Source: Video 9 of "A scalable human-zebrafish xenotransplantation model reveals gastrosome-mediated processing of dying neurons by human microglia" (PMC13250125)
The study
The authors inject microglia-like cells made from human induced pluripotent stem cells into the optic tectum of 2-day-old zebrafish embryos, a brain region with much neuronal death at this stage, and film how the human cells deal with dying neurons.

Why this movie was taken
To follow neuron-derived apoptotic material in a wild-type human cell (cytoplasmic GFP, green). The matching figure panel gives the host as an Irf8st95 mutant, which lacks its own microglia and macrophages, 3 days post fertilization and 1 day after injection. Dying zebrafish neurons carry the secA5-BFP apoptosis reporter (shown orange/yellow). Left: reporter alone, with red dots overlaid; the paper does not explain the dots, which seem to mark followed material. Right: reporter merged with the green cell. Live spinning-disc microscopy, one frame every 30 s; printed clock (h:min:s) runs from 00:00:00 to 01:13:00. A scale bar is drawn; its length is not stated for the movie.

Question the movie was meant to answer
How does apoptotic neuronal material associated with a human microglia-like cell behave over time, and where is it located?

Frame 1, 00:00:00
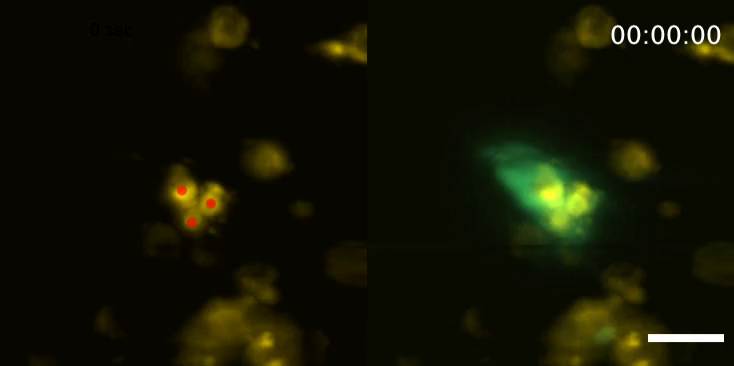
The system is a human phagocyte confronting dying neurons in a living zebrafish optic tectum. A dying neuron flips phosphatidylserine to its outer membrane leaflet; secA5, a secreted annexin A5, binds that lipid, so its signal marks apoptotic neurons and their fragments. Microglia normally recognise the same "eat-me" signal, wrap actin-driven membrane around the corpse and seal it into a phagosome, which then moves inward, acidifies and fuses with lysosomes. If the host is the Irf8 mutant, as the matching figure states, no native microglia compete, which fits the many secA5-positive bodies lying unattached around the human cell, one with a rim brighter than its centre, as expected for a membrane label.

The human cell is already loaded. Its GFP-filled cytoplasm is elongated and polarised, with three main secA5-positive bodies packed together toward one end and a GFP-rich region extending away from them. GFP around and between the bodies suggests they sit in phagosomes, probably from uptake before filming began. Overlap in a single view cannot exclude cargo pressed against the surface or still in an open cup. The movie can test this: internalised cargo should travel with the cell and may be rearranged, fused, degraded or released.

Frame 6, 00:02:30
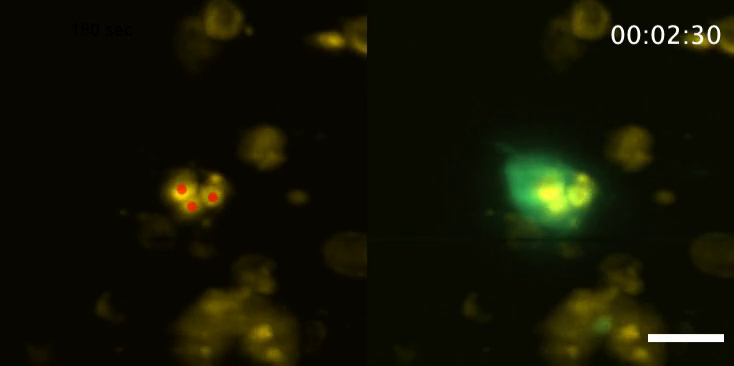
The human cell is pulling in its long axis, and its cargo rearranges as it does so. The GFP-rich end opposite the cargo draws back, mostly in the first 90 s, leaving a blunter, more compact body with a thin, fading process at its former tip. This is probably actomyosin-driven retraction that leaves a retraction fibre; rotation of the cell in depth could also shorten its outline.

Two of the three secA5-positive bodies draw together until they almost touch, while the third stays apart, next to a small bright satellite. Neighbouring apoptotic bodies show only a slight common drift, so this regrouping belongs to the cell and favours cargo held by it. Transport toward the cell centre by dynein on microtubules could bring phagosomes together, but squeezing by the shortening cell would look similar. The two bodies remain distinguishable, so fusion is not shown. The third body's brighter rim suggests label still concentrated at the corpse's surface.

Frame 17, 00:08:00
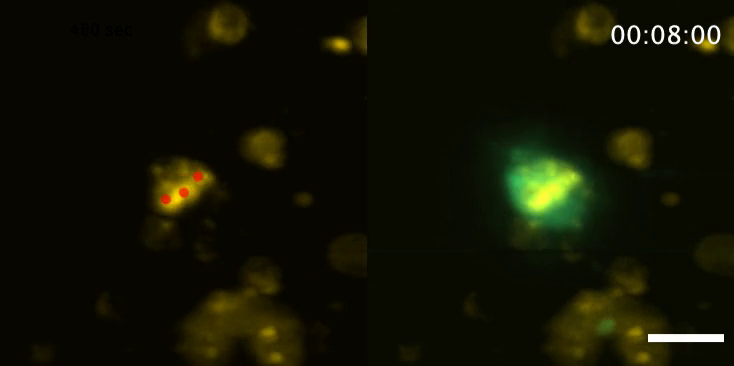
The human cell is remodelling its cargo compartment, bringing the third body into line with the other two. At 03:30 the three secA5-positive bodies still form a triangle. By 06:00 they lie nearly in a row, which then turns further and shifts toward the formerly cargo-poor end, leaving GFP-filled cytoplasm on the side they vacated. Neighbouring corpses barely move, so the cell drives this, strengthening the case for internalised cargo. The change in spacing rules out simple rigid rotation of the cluster; phagosome transport along microtubules, cytoplasmic flow or a change in cell shape could each contribute.

From about 04:30, dimmer secA5-positive material appears beside the row and fills in by 08:00. No outside corpse is seen entering, so it is probably older or smaller phagosomes coming into view, or material spreading from the main bodies. The third body loses its distinct rim and satellite. This could reflect compaction or early breakdown, but overlap in depth would blur them too, so fusion remains unproven.

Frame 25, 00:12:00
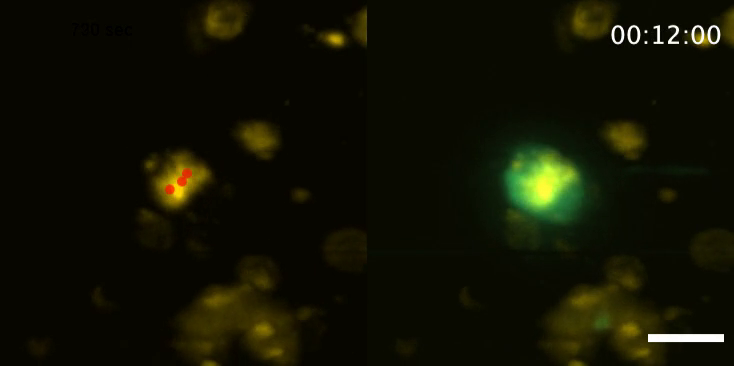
The human cell is gathering its cargo into one central compartment. The three tracked positions close up steadily rather than in a jump, and their span shrinks by roughly 40%. The middle one and one end one are now almost touching, while the secA5 signal around them pools into a single bright mass. The cell also rounds up, losing its angular corner, and GFP-filled cytoplasm now surrounds the mass on nearly all sides, which makes internalised cargo more likely than corpses pressed on one face.

Dynein-driven transport toward the cell centre probably brings the phagosomes together, although rounding could pack them or overlap them in depth. Their boundaries can no longer be resolved, so fusion is plausible but not shown.

A small secA5-positive body becomes distinct at the cell's edge from about 10:30, within GFP; it is probably a separate peripheral phagosome, so not all cargo is joining the mass.

A thin, straight GFP-positive process becomes clear beyond the cargo side and lengthens outward through this interval. It is probably a branch of this cell, although its base is not resolved. It passes just beneath a nearby unattached corpse, which turns irregular and lobed. A gap still separates them, so the corpse may be fragmenting or turning on its own.

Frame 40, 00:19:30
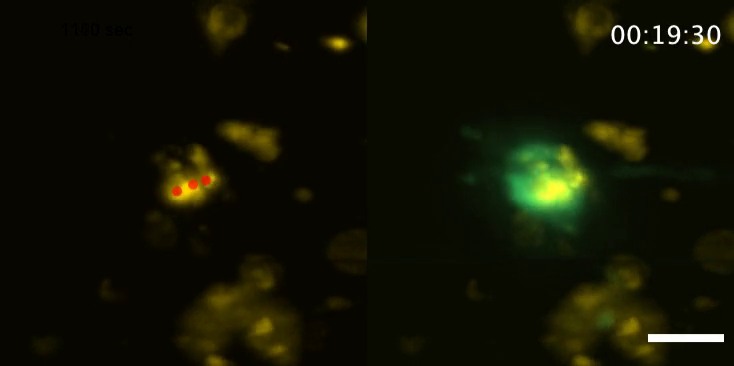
The human cell holds its main cargo in one dense region, but the approach of the bodies proves reversible. Two tracked positions nearly coincide around 13:30–14:30 and again at 18:30, yet separate each time. By 19:30 all three lie in a looser row turned across the cell, with a span about a quarter greater than at 12:00. This weakens my earlier picture of steady gathering and argues against completed fusion of the followed bodies; they more likely jostle or briefly dock.

From 18:00 the broad secA5 signal resolves into a compact bright mass and several smaller bodies arcing around GFP-filled cytoplasm. Phagosomes may be spreading, or fragments budding from larger ones, though turning in depth could also unmask them.

The cell is probing on two sides. The thin process on the cargo side keeps lengthening, and faint GFP-positive tips appear beyond the cargo-poor side from about 16:30, probably ends of other processes. The nearby unattached corpse stretches into a lobed strip reaching closer to the cell, but a gap remains, so capture is not shown.

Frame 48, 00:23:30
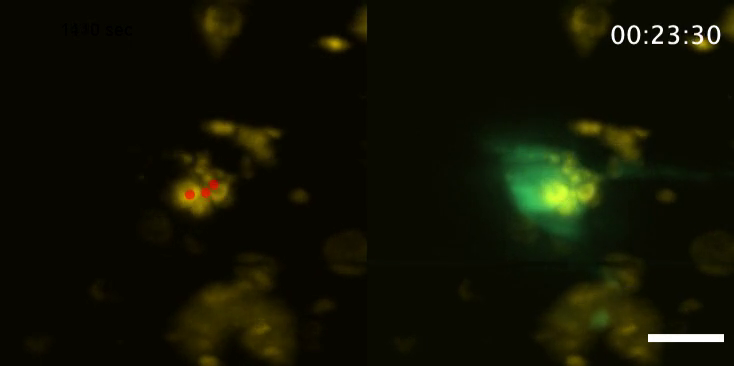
The human cell repolarises: its GFP-filled cytoplasm spreads into a broad, angular sheet on one side, while its secA5-positive cargo shifts to the opposite edge. The earlier probing tips give way to this sheet, probably actin-driven spreading. The thin process on the cargo side persists. GFP also appears at the upper lobe of the large apoptotic mass from about 20:00, and a faint strand points to it from the cell, so the cell has probably sent a new probe there. Nearby corpses do not share the cargo's shift.

The cargo is also remodelled. Around 21:30–22:30, secA5 signal beside the third tracked position forms a curved, tubule-like strand, which by 23:30 gives way to small rounded bodies, next to one with a bright rim and dim centre. In other phagocytes, phagolysosomes shrink by tubulation and budding, so this may be such fragmentation, but a row of touching vesicles turning in depth would look similar. The main bright mass persists, so digestion is not shown. GFP is weak around the outermost bodies, making their internalisation less certain.

The unattached corpse thins and separates into lobes. A faint secA5-positive fragment appears between it and the cell, but neither contact nor uptake is resolved.

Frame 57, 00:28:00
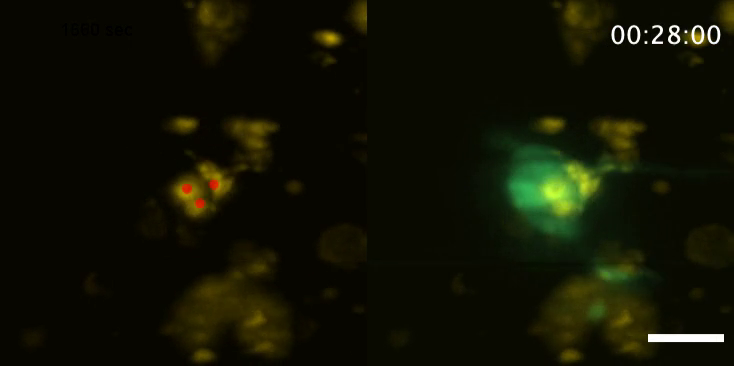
The human cell's cargo docks and separates again. The tracked positions crowd together, two overlapping at 24:30–25:00, then open into a triangle between 27:00 and 28:00. The bright mass now resolves into a rim-bright body and a rounded neighbour, with GFP-filled cytoplasm between them and the small bodies. The mass was therefore probably several packed phagosomes, not one fused compartment, though turning in depth could also unmask them.

The row of small bodies along the cell's upper margin shortens after 27:00, and small secA5-positive bodies cluster at the base of the thin process. By 28:00 a few beads lie along that process. They could be phagosomes moving out or fragments drawn in from the corpse; direction is unresolved. The lobed corpse splits: one lobe drifts away, while the other reaches down to the process. Contact is plausible, but engulfment is not shown.

The cell's probe of the large apoptotic mass grows stronger. GFP at its upper lobe brightens severalfold and spreads along the lobe's base by 28:00, and a faint strand runs to it from the cell, so it is probably this cell's own process end. A second GFP-positive patch deeper in the mass is different: it has been there since the first frame and hardly changes, so it may belong to another human cell.

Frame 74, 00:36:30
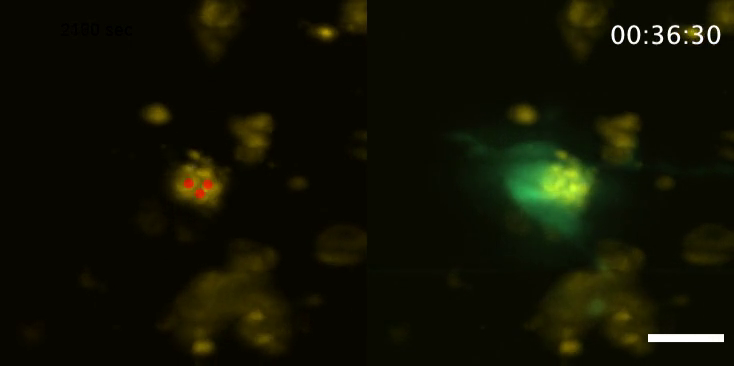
The human cell packs its cargo into one tight, polarised cluster. Until 32:00 the three tracked positions stay apart, with a dark cleft isolating one body from the other two. By 33:30 the cleft has closed and their largest separation has fallen by about a third. This tighter triangle then holds to 36:30, so the packing is steadier than the earlier brief dockings. Inward transport or cortical squeezing probably drives it, though turning in depth could add overlap. Several rounded profiles remain within the secA5-positive mass, which favours clustered phagosomes over one fused compartment.

GFP-filled cytoplasm tapers away from the cargo, and a thin process shows at that pole from about 32:30. The secA5-positive bridge toward the lobed corpse is gone by 29:30, and the corpse stays outside, so that contact did not lead to visible uptake.

The probe of the large apoptotic mass is abandoned at about the same time as the cargo packs. A GFP-positive strand joins the cell to the bright patch at the upper lobe around 29:30–31:30, confirming this cell as its likely source. The patch then loses more than half its signal by 32:00 and is nearly gone by 33:30, with only a faint return by 36:00. No secA5-positive piece visibly leaves with it, so this attempt looks aborted.

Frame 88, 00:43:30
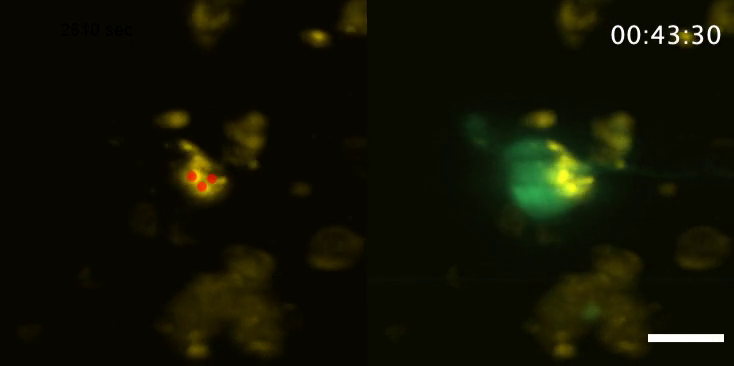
The human cell abandons a probe and rounds up, while its secA5-positive cargo condenses against one edge. Its GFP-positive extension reaches the upper lobe of the large apoptotic mass again until about 39:30, thins by 40:00 and is gone by 41:00. No corpse material visibly returns with it, so contact did not become resolved uptake. The patch deeper in that mass does not follow the withdrawal, as expected if it is a separate structure. On the opposite side, a process becomes blunt and bulb-like by 43:30, probably as actomyosin pulls it back. At the same time faint GFP first overlies the lobed corpse on the cargo side, so the cell may be turning to that target.

The rim-bright profiles clear at 37:30–39:00 give way to a narrower, brighter cluster. Tighter packing or phagosome shrinkage could do this, as could turning in depth. The three tracked positions keep their small triangle: two touch from 40:00 to 43:00 but never coincide, and they stand slightly further apart by 43:30.

A small secA5-positive body moves outward along the cell margin by 41:00, then appears joined to the cluster by a beaded strand. That could be tubulation or touching vesicles; release is not shown.

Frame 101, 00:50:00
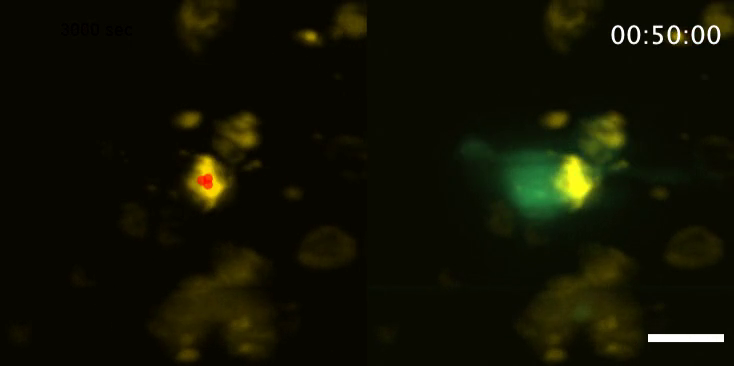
The human cell brings its three followed pieces of cargo together at one site. They stay in a triangle until about 48:00, then close in within two minutes, and by 50:00 all three nearly coincide, unlike the earlier pairwise dockings. The beaded strand is drawn into the cluster by 45:30, so it did not lead to visible release. The secA5-positive mass becomes compact: two bright cores still distinct at 49:00 join into one continuous core by 50:00. Inward transport followed by phagosome fusion would fit. In zebrafish microglia, phagocytic cargo converges on one large compartment, the gastrosome, and this may be a human equivalent. Stacking in depth could look the same, so the test is whether the bodies stay together.

The bulb-like process fades after 44:30 but is visible again at 50:00, so my retraction reading is uncertain; it may have left the focal plane. From 49:30 the cell also covers the neighbouring lobed corpse: GFP spreads over much of its surface, more than at any earlier contact. This could be a cup-like sheet forming, but no closed GFP ring surrounds the corpse, so engulfment is not shown.

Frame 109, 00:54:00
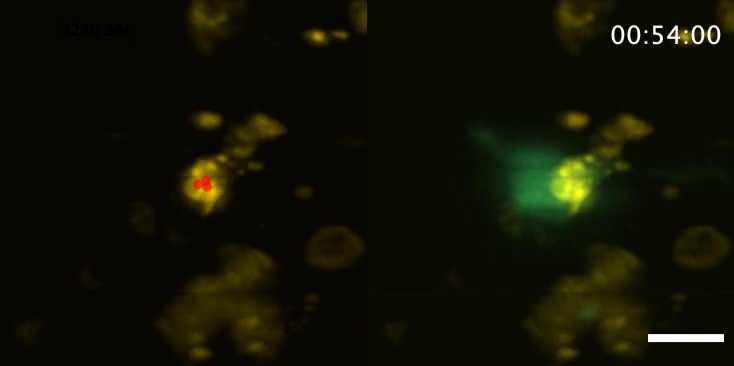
The human cell's three pieces of cargo stay at one site but do not stay fully merged. Their tracked positions practically coincide at 51:30–52:00, part into a small triangle by 53:00, and are drawing in again by 54:00; even at its widest, this triangle is about three-quarters of the spacing they held before converging. The dense secA5-positive core opens into a rounder mass with several rounded profiles, some with dimmer centres. This favours phagosomes packed tightly or stacked in depth over completed fusion, although smaller vesicles could have fused. A gastrosome-like collecting site remains possible.

The cell is also working on the neighbouring corpse. GFP lies over much of it at 50:00–51:00, then thins as the corpse is drawn out into a lobed strip toward the cell from 51:30, and by 52:00 secA5-positive beads link it to the cargo. GFP-positive processes lie among the beads, so contact is now convincing. The corpse's far end moves away from the cell, more than the general tissue drift, as the chain lengthens. The cell may be nibbling off fragments, but beads leaving the cargo would look similar; no bead is clearly seen crossing either way.

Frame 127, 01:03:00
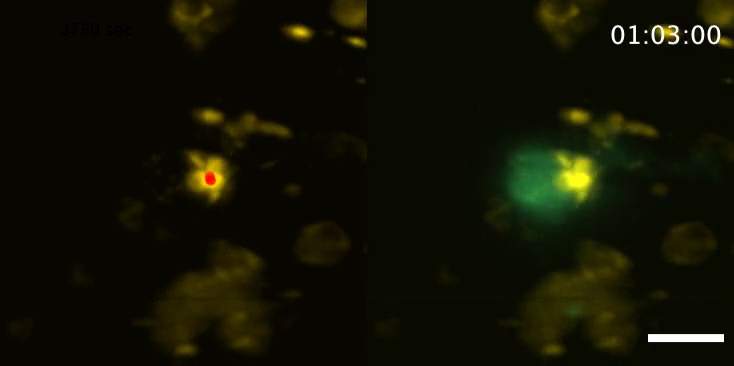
The human cell keeps its three followed bodies at one site and tightens them again. The secA5-positive cargo elongates along the cell's edge at 57:00–58:30 with the tracked positions close together in a short line, shortens by 01:01:30, and by 01:03:00 the positions nearly coincide on a dense core with short arms radiating from it. This recurring site fits a gastrosome-like hub where phagosomes dock, with the arms as tubules or attached vesicles. Similar overlap loosened after 52:00, so fusion remains unproven. Tiny secA5-positive specks, sparse and faint at the cargo-poor side before, become more numerous there from 57:00–58:30, probably small vesicles.

Meanwhile the cell swaps probes. Its far-side process is gone by 57:00, while GFP reappears at the upper lobe of the large apoptotic mass from about 55:00 and is strongest there at 57:00. A process joins it to the cell, clearest at 58:00–58:30, and has withdrawn by 01:01:30 without visible cargo. The unchanging patch deeper in that mass takes no part.

The beaded link to the lobed corpse breaks by 58:30. Its nearest lobe then spreads into a thin, dim ring and fades almost completely, but no fragment is seen entering the cell; piecemeal nibbling or movement out of focus could explain this.

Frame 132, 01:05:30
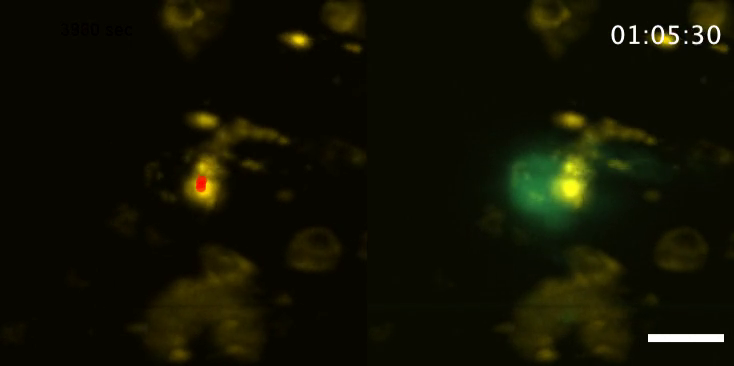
The human cell keeps its three followed bodies docked at one hub, while smaller secA5-positive material rearranges around it. The tracked positions loosen into a small triangle at 01:04:00–01:04:30, then close into a short overlapping row by 01:05:30. The dense core persists throughout, unlike at 52:00–53:30. Its radiating arms shorten or disappear, leaving a rounder core with small beads on the corpse-facing side. Tubules could be retracting or breaking into vesicles at a gastrosome-like compartment, but turning in depth could do the same, and fusion is still unproven.

The link to the lobed corpse returns from 01:04:00 as a dim beaded strand. Beside it, a GFP-positive process becomes more distinct, overlapping a secA5-positive fragment that is brightest at 01:05:30. This process may be holding or collecting debris, but no bead is clearly seen moving into the core.

The specks at the cargo-poor side become clearer, forming an arc within GFP-filled cytoplasm. They are therefore probably small internal vesicles, spread well beyond the hub.

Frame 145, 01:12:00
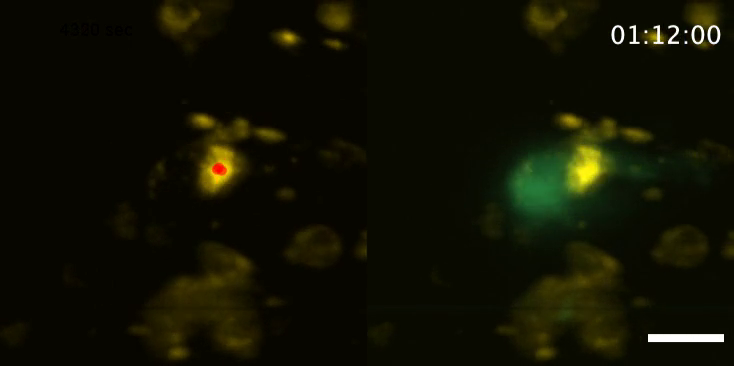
The human cell keeps its three followed bodies together and moves the hub as a unit toward the base of its corpse-facing process. The tracked positions loosen slightly at 01:06:30 and 01:09:00 but overlap throughout, and nearly coincide from 01:09:30. This is the longest docking so far, strengthening the gastrosome-like interpretation; the uneven outline still allows tightly packed phagosomes, so fusion remains unproven.

Small secA5-positive profiles stacked beside the core at 01:07:30 draw close and blend into a broader mass by 01:12:00, probably by docking or fusion of smaller vesicles, though turning in depth could merge them too. Most of the hub's shift comes after 01:07:30, while the GFP-filled cell body stays in place and nearby corpses drift slightly the other way, so transport or cytoplasmic flow within the cell probably drives it. GFP-filled cytoplasm rounds up behind the hub, and the process extends beyond it.

The secA5-positive fragment along that process breaks into beads by 01:07:30, then fades. Piecemeal collection is possible, but no bead is seen entering the hub, and the lobed corpse remains outside.

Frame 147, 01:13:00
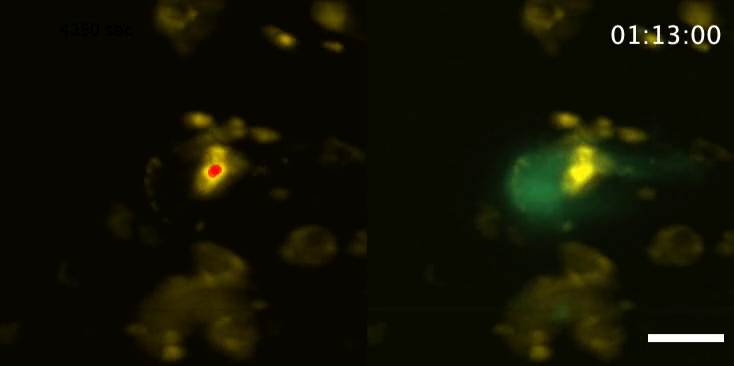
The human cell ends the movie with its three followed bodies still docked at one hub. Their tracked positions stay almost coincident, as they have since 01:09:30, and the secA5-positive mass narrows around a brighter centre while keeping a distinct upper lobe. Closer packing or fusion of phagosomes into a gastrosome-like compartment would fit, but a turn in depth could also concentrate the signal. The hub's slight shift is shared by nearby corpses, so it is tissue drift this time, not transport.

The secA5-positive specks opposite the hub sharpen into a beaded arc just inside the GFP-positive margin. They are probably small peripheral vesicles, though this edge-following pattern leaves room for debris on the cell surface, so my internal reading is less secure.

The lobed corpse remains outside. Over the movie, apoptotic material mostly travelled with the cell and converged in steps: loosely spread at first, packed into a triangle after 33:00, held at one site with only brief loosening from 49:00. Neither complete fusion, digestion nor new uptake was resolved.

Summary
A human microglia-like cell, already loaded at 00:00:00, gathers apoptotic neuronal material marked by secA5-BFP, which binds exposed phosphatidylserine. Three main bodies lie within or against its GFP-filled cytoplasm, probably in phagosomes. They converge in steps. Their widest spacing drops by about a quarter after 10:00, though pairs dock and part (13:30–14:30, 18:30, 24:30–28:00). At 32:00–33:30 they pack into a tighter triangle. At 48:00–50:00 all three close onto one site, and afterwards they loosen only briefly (53:00, 58:30, 01:04:30), never regaining their former spacing. From 01:09:30 to 01:13:00 they nearly coincide in one dense mass. Transport by dynein could do this, as it carries large phagosomes inward in macrophages (PMC5719076); cytoplasmic flow or cortical squeezing could too. Meanwhile the cell probes neighbouring corpses: the large apoptotic mass three times (about 20:00–33:00, 36:00–40:00, 55:00–01:01:00) and the lobed corpse, which GFP partly covers at 49:30–51:00. No uptake is resolved. The cargo's total signal falls by about a third, but so does that of corpses outside, so the loss is no evidence of digestion.

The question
The movie answers where and how, but not whether the material fuses. The apoptotic material stays with the human cell as several mobile bodies that dock reversibly at first (00:00:00, 19:30, 36:30), then converge on one dense, off-centre hub (from 50:00; 01:03:00, 01:13:00). Their rearrangement differs from the drift of outside corpses, and at 01:07:30–01:12:00 the hub moves while the cell body stays in place. With the GFP around them at 12:00–19:30, this makes an internal location likely. The final hub lies where the rounded cell body meets its corpse-facing process. A single view cannot exclude surface-bound cargo, especially at the edge where GFP is weak. Convergence is clear; fusion into one compartment is plausible but unproven, because stacking in depth would look the same.

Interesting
1. The human cell's phagosomes dock and part before lasting convergence. In other cells, phagosomes move both ways along microtubules (PMC11130734), so docking may be a reversible step before fusion into a gastrosome-like compartment. Confidence is high for stepwise convergence, moderate for reversible docking, low for fusion. Fast volumetric imaging with a phagosome-membrane marker and photoconvertible cargo would test content mixing; a centrosome marker and dynein inhibition would test transport.

2. The loaded cell reaches the same lobe of the large apoptotic mass three times and withdraws without visible cargo (by 33:00, 41:00 and 01:01:30). Zebrafish microglia abort about 40% of their phagocytic cups, and those bloated with undigested neurons engulf less (PMC9674339), so this cell may be limited by its load, or the target may be poor. Confidence is moderate for contact, low for the cause. Comparing capture per contact in loaded and empty cells, using membrane and actin reporters, would test this.

3. Small secA5-positive specks opposite the hub, sparse before, become more numerous from about 57:00 and form an arc along the cell margin by 01:13:00. They could be peripheral vesicles, surface debris, or phosphatidylserine exposed by the human cell itself. Confidence is high for the final pattern, low for its identity. Membrane and endolysosomal markers, with a pH-sensitive reporter, would separate these possibilities.

